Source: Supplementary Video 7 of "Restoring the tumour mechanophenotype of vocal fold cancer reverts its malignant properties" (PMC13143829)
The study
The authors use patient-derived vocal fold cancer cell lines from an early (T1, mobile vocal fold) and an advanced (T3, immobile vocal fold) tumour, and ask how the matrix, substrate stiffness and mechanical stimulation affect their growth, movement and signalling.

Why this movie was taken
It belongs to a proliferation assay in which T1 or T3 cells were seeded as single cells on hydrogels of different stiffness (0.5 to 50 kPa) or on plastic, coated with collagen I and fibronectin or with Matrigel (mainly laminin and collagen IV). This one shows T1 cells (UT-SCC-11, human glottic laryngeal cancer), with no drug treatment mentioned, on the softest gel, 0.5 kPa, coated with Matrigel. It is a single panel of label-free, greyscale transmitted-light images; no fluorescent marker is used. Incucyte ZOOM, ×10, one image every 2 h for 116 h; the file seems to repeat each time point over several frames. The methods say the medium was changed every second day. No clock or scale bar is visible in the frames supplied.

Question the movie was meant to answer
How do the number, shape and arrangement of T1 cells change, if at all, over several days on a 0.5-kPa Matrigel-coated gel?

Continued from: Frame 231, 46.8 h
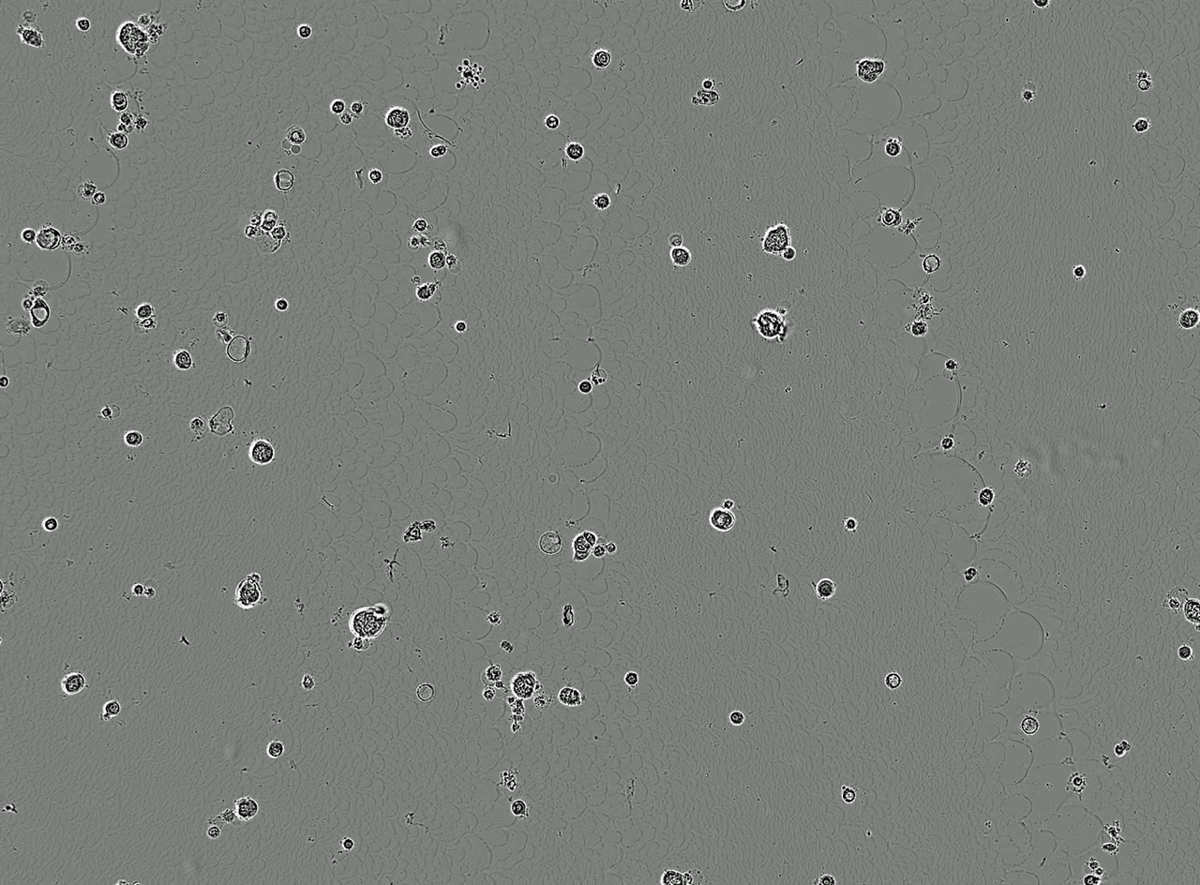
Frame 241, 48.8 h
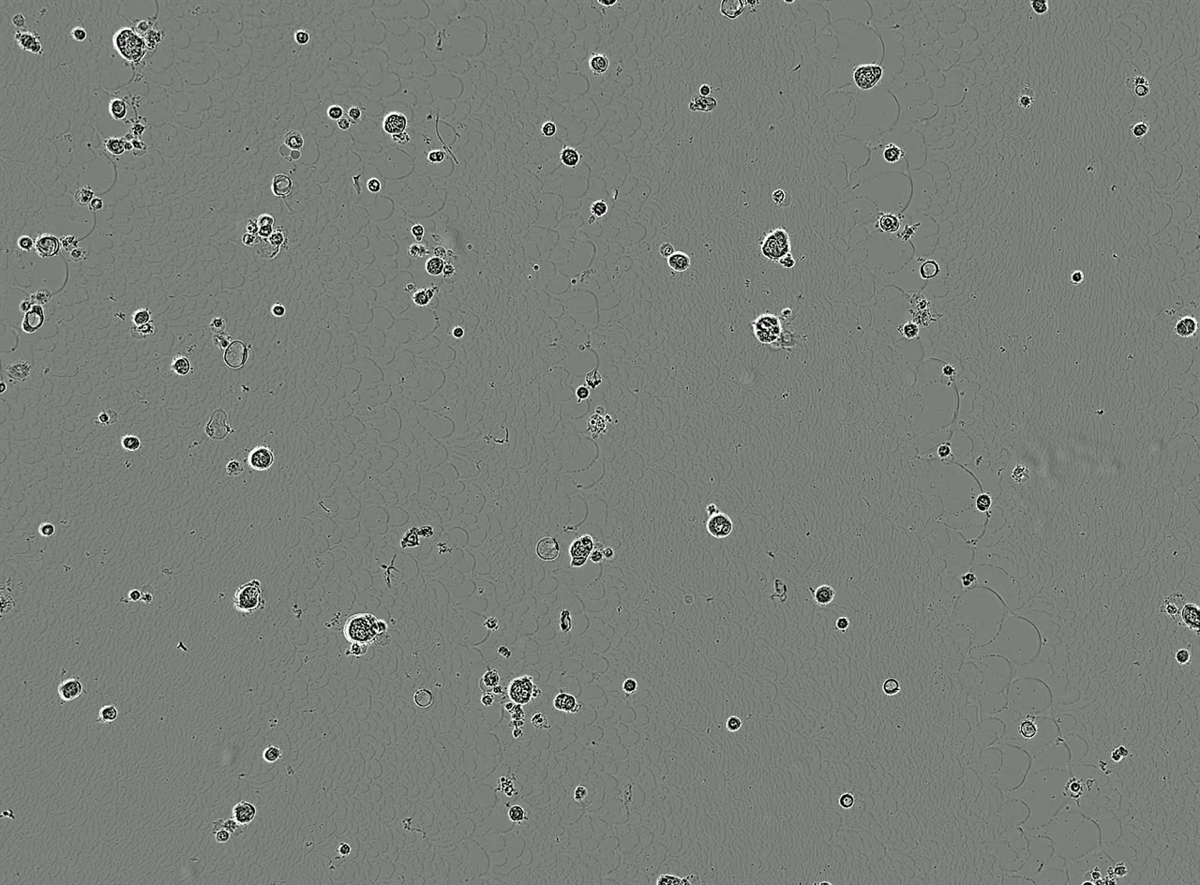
Weak attachment to the gel still governs where many cells sit, while cohesion holds the aggregates together. Loose bodies change places within the field. The scattered granules of one dead cell vanish, a ragged body lands among the central cells, and a round cell appears alone above the upper central aggregate. Another round cell disappears from one spot as a similar one appears nearby, so new outlines cannot be counted as births. Handling for a medium change would explain this reshuffling, but the slight shift of the whole field is no evidence for it, since similar offsets occur between many time points.

Most large aggregates stay in place and keep tightening. An upper, lobed cluster becomes a smoother ovoid, and a small neighbour is drawn closer against the upper central aggregate, fitting cadherin adhesion under cortical tension. The sphere below it loses its ragged coat, leaving bright, cohesive cells, and beside it lies a pale, thin cell with its nucleus visible. Captured debris therefore seems to stick only loosely, unlike this flat cell, which stays attached to the sphere while it touches the gel.

The lone tapered cell in the lower left has withdrawn its process and is round again. No division is clear.

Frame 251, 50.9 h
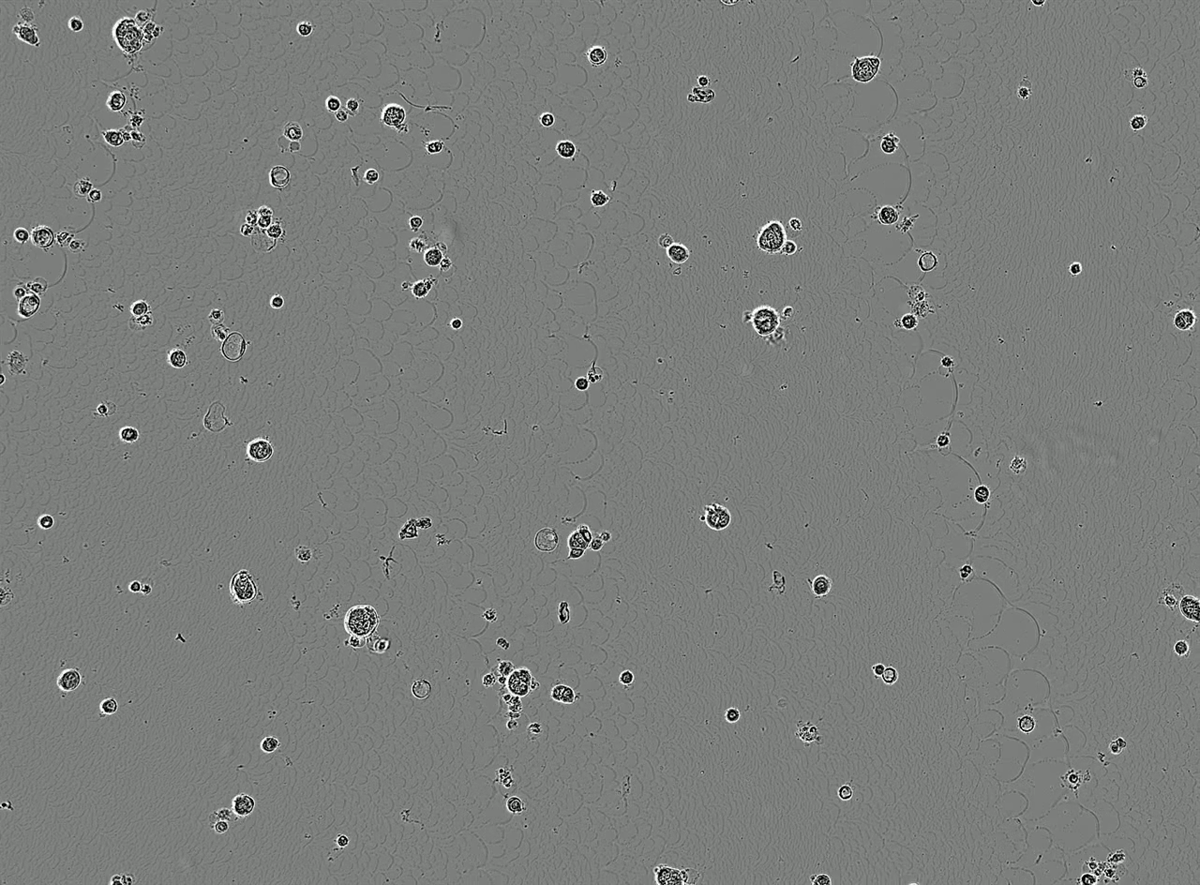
Weak anchorage is still moving single cells and debris around, while the largest aggregates round up by loosening their attached bodies. The lower large sphere shows this best: the lobe that had been pressed to its side now lies below it as a separate, pale-centred body, leaving a rounder outline. Captured bodies can therefore fail to integrate, perhaps because dying cells lack strong cadherin contacts. The upper central aggregate also smooths, with small round cells beside it. On another sphere, small bodies that stood as a stalk now sit around its edge, so the sphere or its cargo probably rolled.

One pale, thin-rimmed cell gains a small dark neighbour, and drift rather than division explains the pair: the small cell was alone nearby at 46.8 h, closer at 48.8 h and is touching now. A ragged corpse vanishes and others appear elsewhere. Whether a medium change or plate movement drives this cannot be told from the small field offsets, which recur throughout the film. A flat cell with its nucleus visible remains at the edge of the lower of the two central aggregates, so spreading has not stopped entirely.

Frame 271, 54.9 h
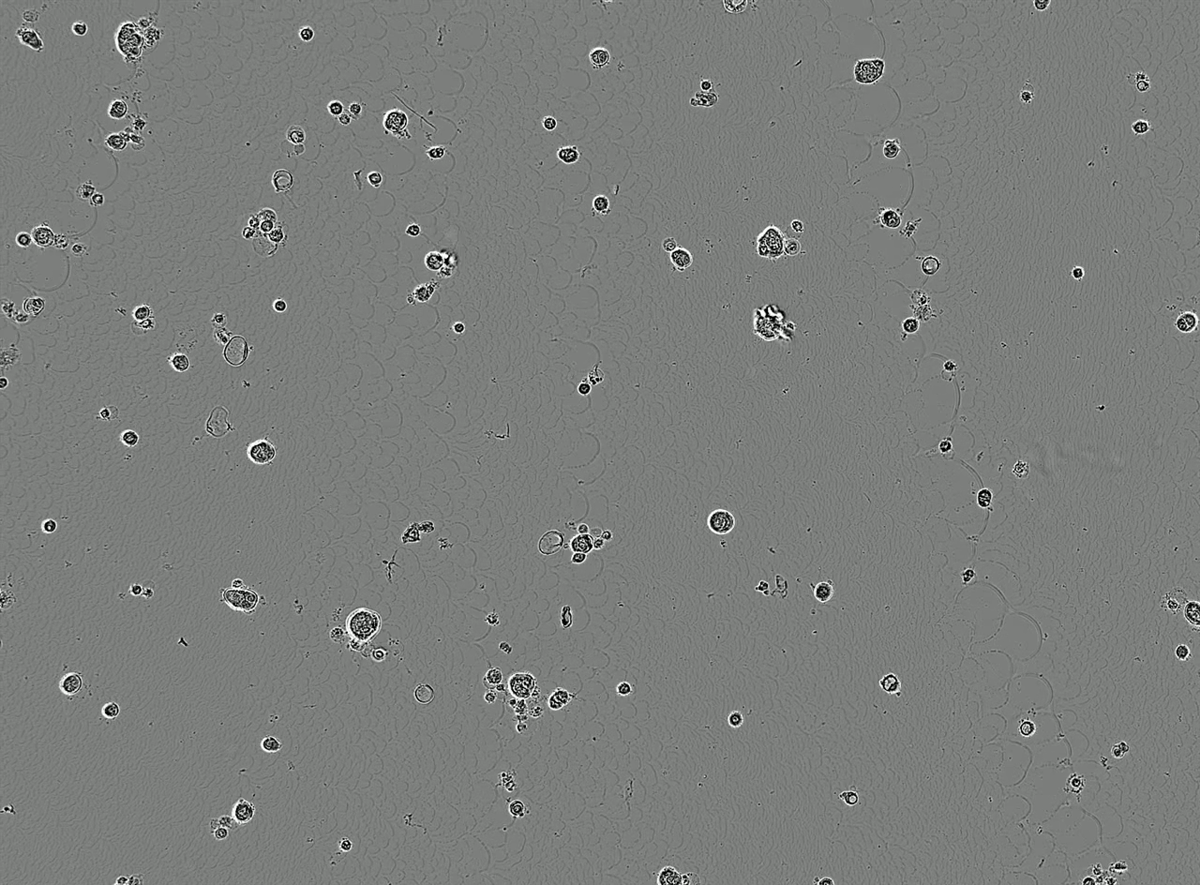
Compaction and breakdown are now taking place in different aggregates. The lobed, ragged cluster below the central pair of large aggregates becomes a smooth sphere by 52.9 h and stays so, fitting strong cell-cell contacts under cortical tension after loose material detaches. The small cell that drifted onto a pale, thin-rimmed one closes with it into one compact body with a ragged rim, so two unrelated cells have probably adhered and drawn together.

The lower of the two large central aggregates goes the other way. A thin, pale cell with its nucleus visible still spreads from its lower edge at 52.9 h, but by 54.9 h the aggregate has become an irregular mass of bright lumps. Dying cells may be losing their contacts, but debris landing on it or lifting out of focus could look similar, as a blurred bright body also appears beside another group. The cohesion I inferred at 48.8 h was therefore not secure.

Anchorage remains weak: an upright oval aggregate now lies sideways, and one corpse has vanished. A pale shell beside a cluster changes from round to oval, probably passively. No division is clear.

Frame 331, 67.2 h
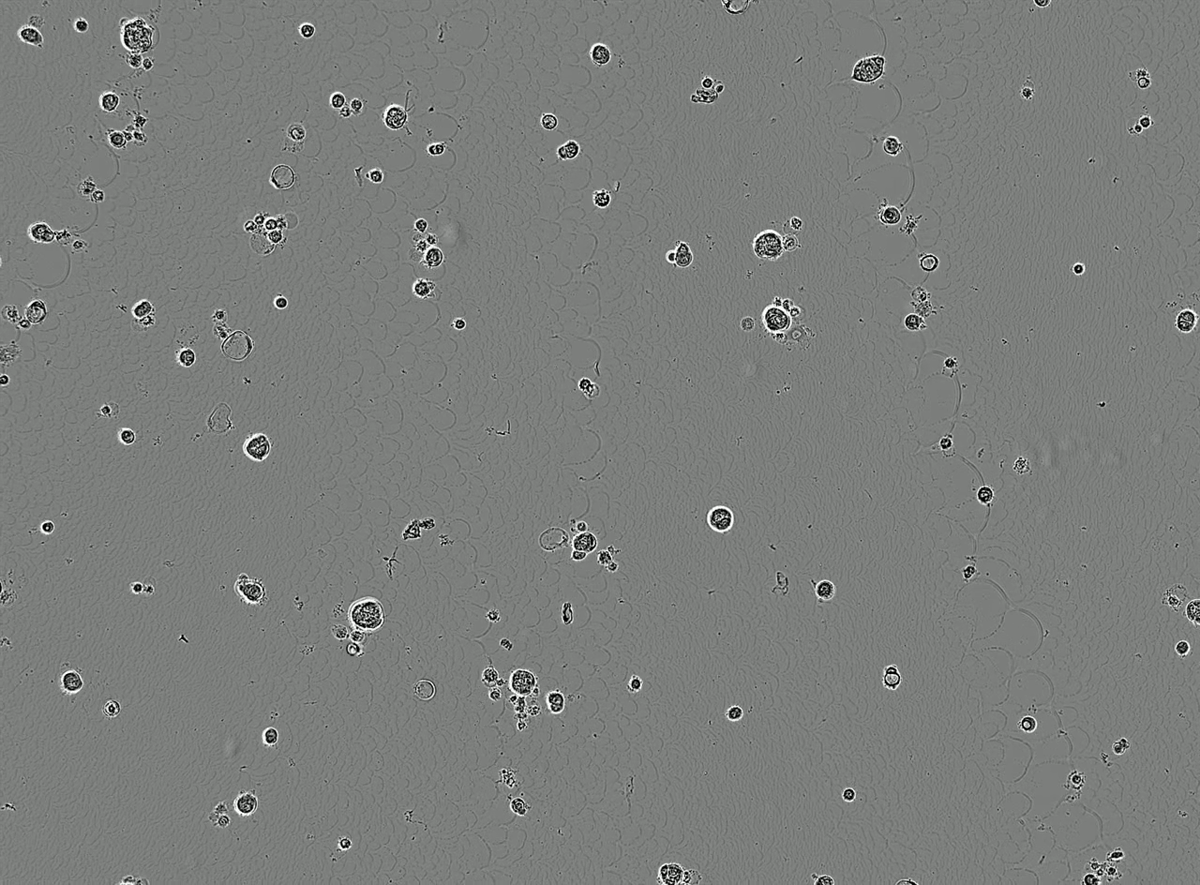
Cohesion is proving durable: the lower large central aggregate, ragged at 54.9 h, is a smooth-edged sphere by 57.0 h and stays so through 67.2 h, with small bodies around its rim. I was probably wrong to suspect that it was losing its contacts; loose or out-of-focus debris lying over it fits such a fast recovery better. From 59 h a flat cell with a clear nucleus lies beside it on the gel and is still there at 67.2 h.

One aggregate, in the upper right beside the scalloped matrix, is now pulling on its surroundings instead of rounding. By 57–61 h its ball has become lemon-shaped, with pointed corners at the gel, as expected when a cohesive group gains anchored ends and tension runs between them. Its outline covers about 60% more area than near 25–30 h, so growth inside it is likely, though captured cells could add to it.

Small attached bodies are held by their aggregates rather than by the gel. A short chain beside one cluster swings back and forth between frames, and a ragged remnant pivots around a single round cell, so passive motion explains this better than crawling. The large lower-left sphere looks slightly bigger with a broader bright rim. One isolated cell becomes two-lobed, a possible division, but drift is not excluded. Most single cells simply persist.

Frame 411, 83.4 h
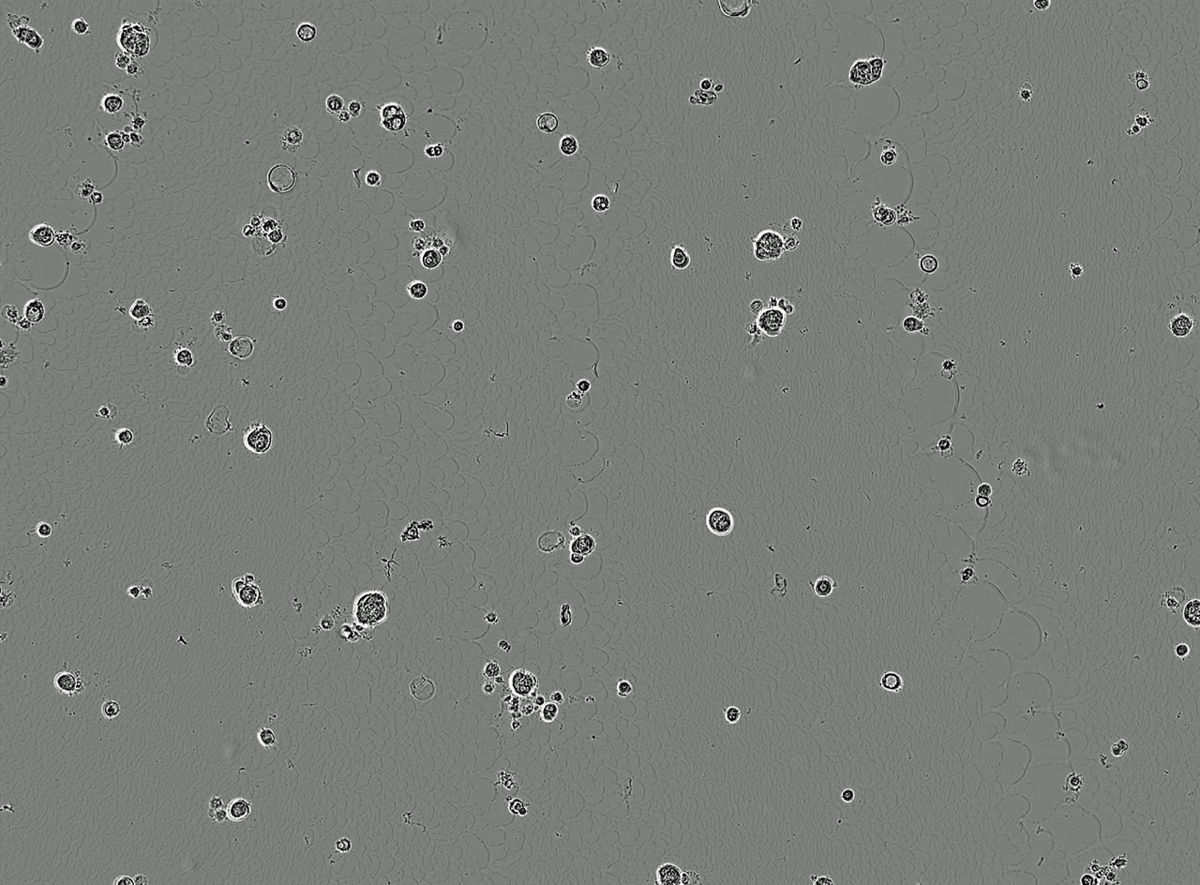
Division without spreading probably continues. A round cell beside the scalloped matrix becomes two bodies at 77.9 h, with no partner seen approaching, and still is a pair at 83.4 h. A body to the left of the central aggregates also resolves into two at 77.9 h and closes into one outline by about 80 h, but it grew from two cells that settled on a corpse near 8–10 h, so it may be old partners loosening briefly. An unequal pair draws into a single teardrop by 75.3 h, probably through cadherin contacts and cortical tension.

The large lower-left sphere becomes broader and slightly oval by about 75 h and stays so, which favours real enlargement over a focus change, although captured neighbours could contribute as much as division.

Two lone cells near the top of the field become larger, pale-centred and thin-rimmed. One has been widening since about 15 h and keeps a dark crescent at its edge, which suggests a huge vacuole displacing living cytoplasm as readily as dying. Such swelling can reverse: a cell in the lower right that was a pale shell near 41 h is compact and dark at 67–75 h, before it turns ragged and vanishes by about 79 h.

A small chain docks with a cluster near 72 h, then separates, so contact alone does not ensure incorporation. At the lower central aggregate the flat cell narrows after about 71 h to a curved blade, either a spindle or a sheet seen edge-on.

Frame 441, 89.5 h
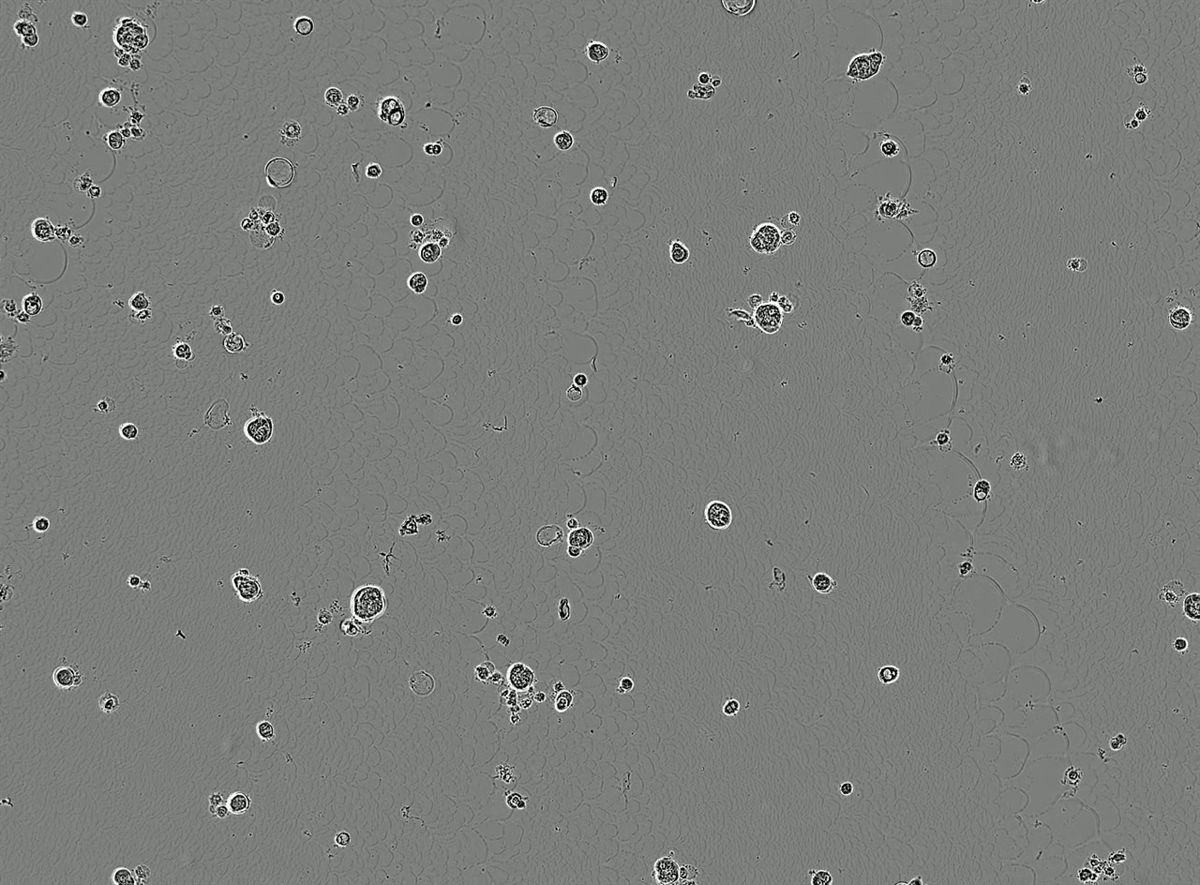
The pair beside the scalloped matrix that probably arose by division near 78 h is tightening: its two bodies press closer by 89.5 h but remain distinguishable. This fits daughters staying bound and shrinking their free surface through cadherin contacts and cortical tension.

The lower large central aggregate holds an elongated projection at its side at 85.5–86.5 h, which becomes shorter and broader by 87.5–89.5 h, with an outlined body inside it. The same aggregate carried a flat, nucleated cell at about 69 h and a narrow blade after 73 h, and this cell type has alternated between flat and spindle since the first hours. It is therefore probably one thin cell, tethered to the aggregate, that changes shape or tips edge-on rather than holding the Matrigel steadily.

Death continues. A pale swollen cell at the end of a short chain loses its thin-rimmed outline by about 87.5 h, leaving a smaller granular body, which suggests lysis or collapse. Another cluster beside the scalloped matrix becomes a ragged, granular mass, its round cell no longer distinct. The largest spheres keep their shape without clear growth.

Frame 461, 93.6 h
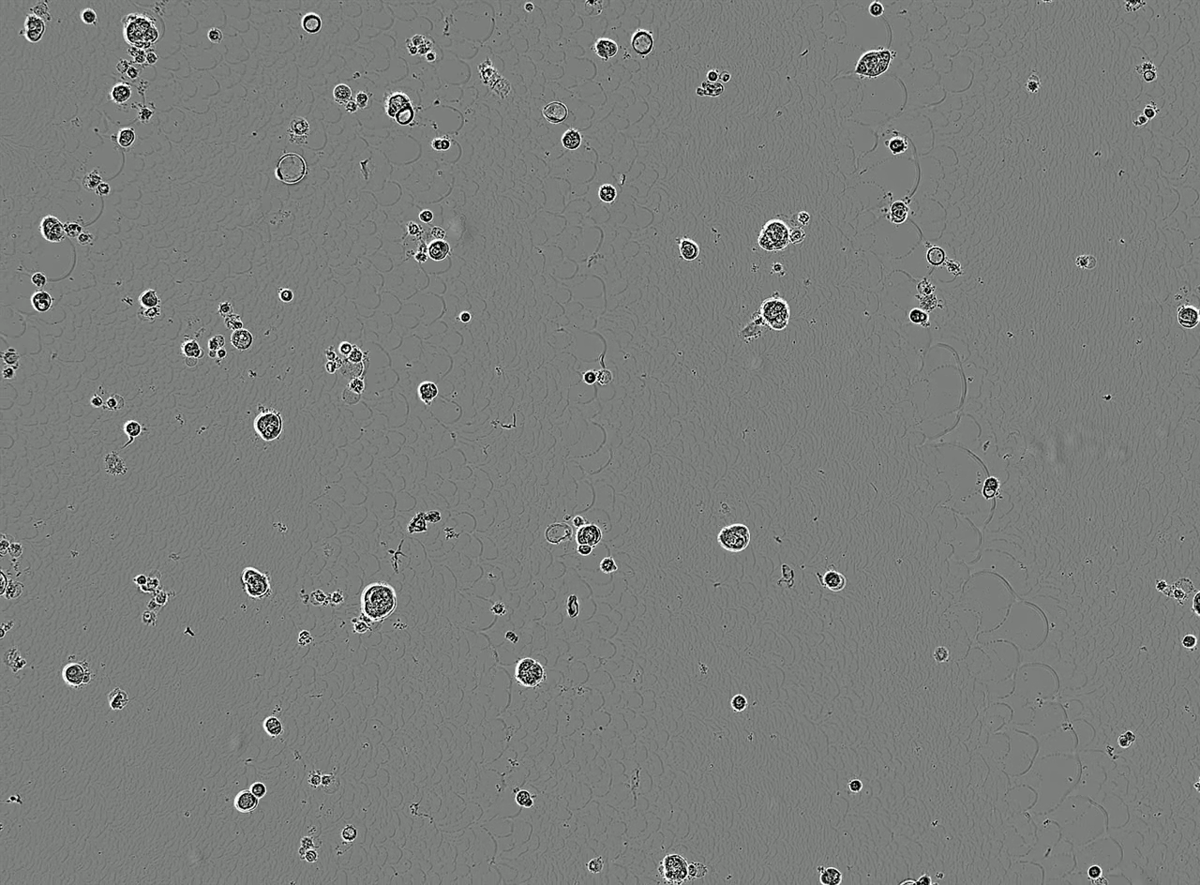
Fluid movement has probably sorted the population by strength of adhesion. Little changes until 93.0 h, apart from a large pale shell drifting in beside the scalloped matrix by 91.6 h. By 93.6 h that shell and others are gone, and round cells vanish from some places and appear in others: about a fifth of all bodies are lost from their positions, against one or two in each of the preceding intervals. A medium change would explain this; division and death would not act so abruptly.

The lower central sphere loses its entire skirt of small bodies but stays round and in place, so its inner cells hold together far more firmly than its satellites did. Several single cells and the large spheres also remain, so they have some grip on the Matrigel despite being round. The sphere to their right becomes oval and its outline grows by about 15% at once, so it probably captured a neighbour.

The projection at the lower of the two central aggregates now lies flat on the gel as a pale, thin cell with a faint nucleus and a dotted edge, so it survives the disturbance attached to its aggregate. A lone round cell in the lower left has put out a thin, curved process. The ragged mass beside the scalloped matrix again shows a distinct round cell, so I was probably wrong to read it as death; debris likely hid the cell.

